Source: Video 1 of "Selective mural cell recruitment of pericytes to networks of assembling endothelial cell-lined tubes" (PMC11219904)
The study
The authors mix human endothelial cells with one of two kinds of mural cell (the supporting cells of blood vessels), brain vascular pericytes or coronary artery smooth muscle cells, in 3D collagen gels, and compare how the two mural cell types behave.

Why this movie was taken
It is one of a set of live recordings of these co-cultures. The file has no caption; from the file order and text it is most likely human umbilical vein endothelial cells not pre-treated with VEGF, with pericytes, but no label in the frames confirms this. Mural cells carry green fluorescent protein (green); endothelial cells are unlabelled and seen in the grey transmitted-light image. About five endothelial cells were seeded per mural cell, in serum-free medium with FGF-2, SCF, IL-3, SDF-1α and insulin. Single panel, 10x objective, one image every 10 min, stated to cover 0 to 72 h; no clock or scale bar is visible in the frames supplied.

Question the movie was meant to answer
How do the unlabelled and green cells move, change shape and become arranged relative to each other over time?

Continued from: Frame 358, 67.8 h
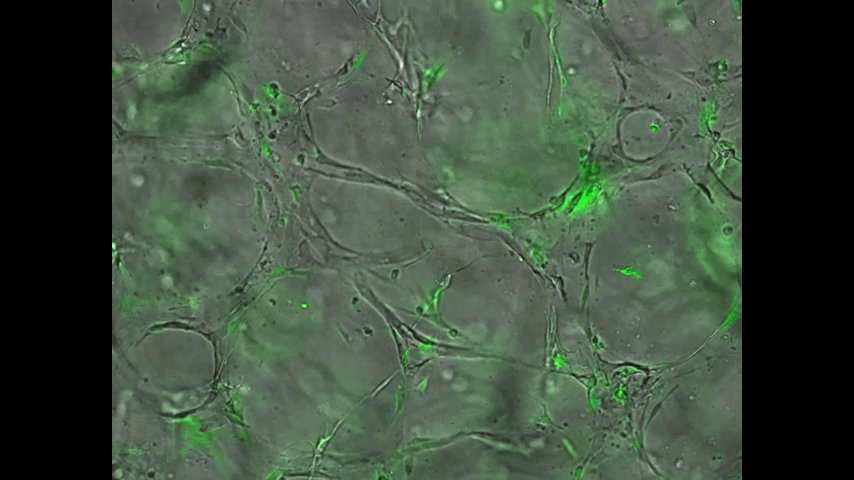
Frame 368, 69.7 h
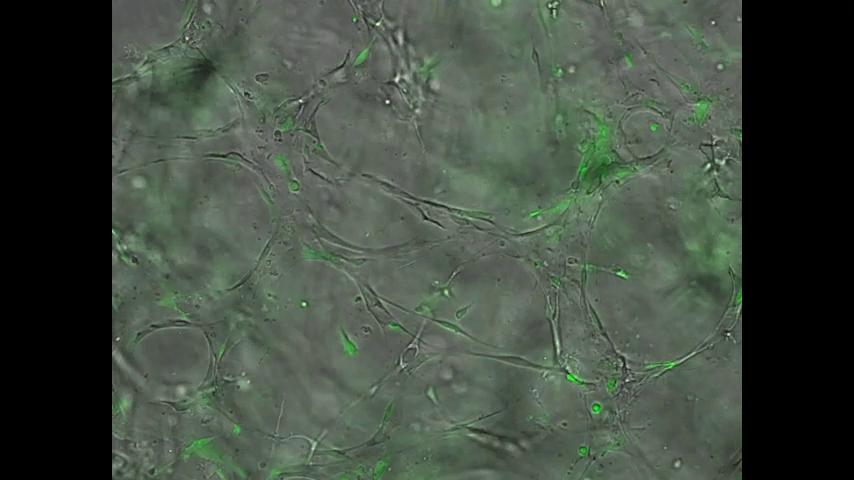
The mural cells are redistributing along a network that otherwise keeps its layout. The cluster at the central junction, compact until 68.4 h, spreads again: it lengthens down the main cord by 68.8 h, then fans upward and toward the circular opening. This probably reflects Rac-driven protrusion along endothelial or matrix tracks, so its consolidation was temporary. A mural spindle in the right-hand opening rounds up at 68.2 h, then re-extends and reaches the strand beside the vertical cord by 69.7 h. Conversely, a mural cell on the lower-central node leaves after 68.4 h and crosses into open collagen, so PDGF-BB, if present, does not hold every cell in place.

That second strand is continuous from 69.3 h, so the connection is real, though the weakly GFP-positive spindle within it means it is not purely endothelial. Near the top, the endothelial process that ends at a mural cell looks beaded by 68.2 h but still reaches that cell at 69.7 h; below them, finer processes shrink to a granular remnant and the mural cell shortens to a compact spindle, suggesting local retraction rather than loss of the strand. A small opening is again visible at the lower-central node, so its earlier narrowing was either focal or reversible.

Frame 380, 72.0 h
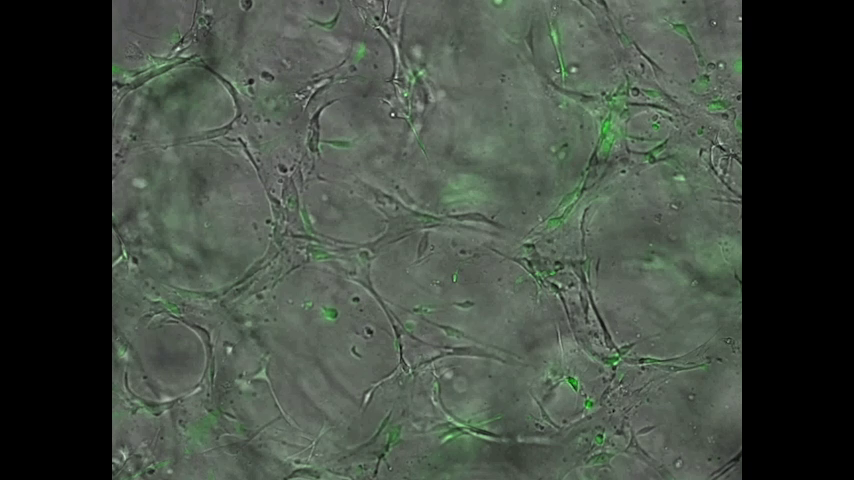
The mural cells end the recording by lining up along the endothelial strands instead of staying bunched. At the central junction, the broad fan narrows between 70.5 and 71.2 h into two elongated groups, one beside the circular opening and one lower on the cord. Another mural cell separates from the fan and shifts along the opening's lower rim by 70.9 h. Actomyosin contraction, guided by adhesion to endothelium, basement membrane or aligned collagen, probably draws them into line; PDGF-BB may contribute. The endothelial opening they border is now only about half as wide as at 51 h.

The mural spindle from the right-hand opening completes its crossing. It enters the top of the vertical cord by 70.9 h and is a compact, crescent-like body among dark granules from 71.2 to 71.8 h; whether it is settling or dying is unclear. The spiky processes beside it belong to a neighbouring mural cell already on the cord. By contrast, the one in open collagen near the lower-central node shortens and rounds up without reaching a strand.

The broad endothelial loops reappear at 70.9 and 72.0 h, again tracking focus, so the network persists. At 72 h mural association is extensive but uneven, and neither lumens nor continuous mural coating can be confirmed.

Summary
Endothelial cells build a branched network by invading collagen and joining, while mural cells associate with it later and reversibly. At 0 h both populations are dispersed and mostly rounded. Endothelial cells extend processes from about 3 h, link into multicellular cords from about 9.5 h and connect separate groups by 24.7 h; at least two probably divide at 15 to 16 h. By 33.8 h they form longer, wider cords, which they keep remodelling to 72 h. In similar gels, integrin adhesion, MT1-MMP and Cdc42/Rac signalling drive this assembly; none was measured here.

Mural cells elongate unevenly. Some lie along endothelial branches by 15.6 h, and several align near the central junction by 50.3 h. Others stay compact, detach or cross open collagen as late as 63 to 70 h, and one fragments, probably dying, at 43.3 to 44.5 h. At 72 h many lie along strands, but some remain apart. PDGF-BB attraction, pre-cut tunnels and aligned collagen could each guide them. Repeated focal shifts account for much apparent cord loss, and lumens and continuous mural coating remain unproven.

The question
The movie answers the question partly. It shows the sequence clearly: dispersed cells (0 h), an endothelial network with scattered mural partners (33.8 h), mural cells aligned along strands (50.3 h), and a persistent network with uneven association (63.1 and 72.0 h). Endothelial cells elongate and connect into cords; mural cells switch between compact, spindle and branched shapes, moving along strands and between them. Contact arises from either side: mural processes reach an endothelial branch tip at about 30 h, and endothelial branches sometimes reach nearly stationary mural cells. The movie cannot show whether mural cells wrap tubes, because depth and focus are ambiguous, nor whether attraction exceeds chance. It also cannot compare pericytes with smooth muscle cells. Absolute times are uncertain: the file holds only 287 distinct images, which at one per 10 min would span about 48 h rather than 72 h.

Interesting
First, endothelial contact does not anchor mural cells. One leaves a branch and crosses the next cord within about 1.5 h (38.0 to 39.5 h); another bridges toward a node by 63.1 h, then draws back to its strand by 65.2 h. Immature basement membrane or weak adhesion could explain this. I am fairly confident of the movements, not the cause. Track cells in 3D with labelled collagen IV and N-cadherin, with and without PDGFRβ blockade.

Second, a bright mural cell barely moves for over a day and a half, then migrates after an endothelial strand approaches (36.9 to 41.4 h). A newly cut tunnel or local signal may release it. Confidence is low: this is one cell. Image collagen by reflection, and inhibit MT1-MMP in endothelial cells only.

Third, endothelial cells round and steadily narrow the upper-right opening, which roughly halves in width between 51 and 72 h, with mural cells along its rim at the end. Actomyosin tension or spreading cell edges might close such loops. I am fairly confident of the narrowing, because it continues through changes of focus, but not of its cause. Test with z-stacks, F-actin imaging and laser cuts or blebbistatin.

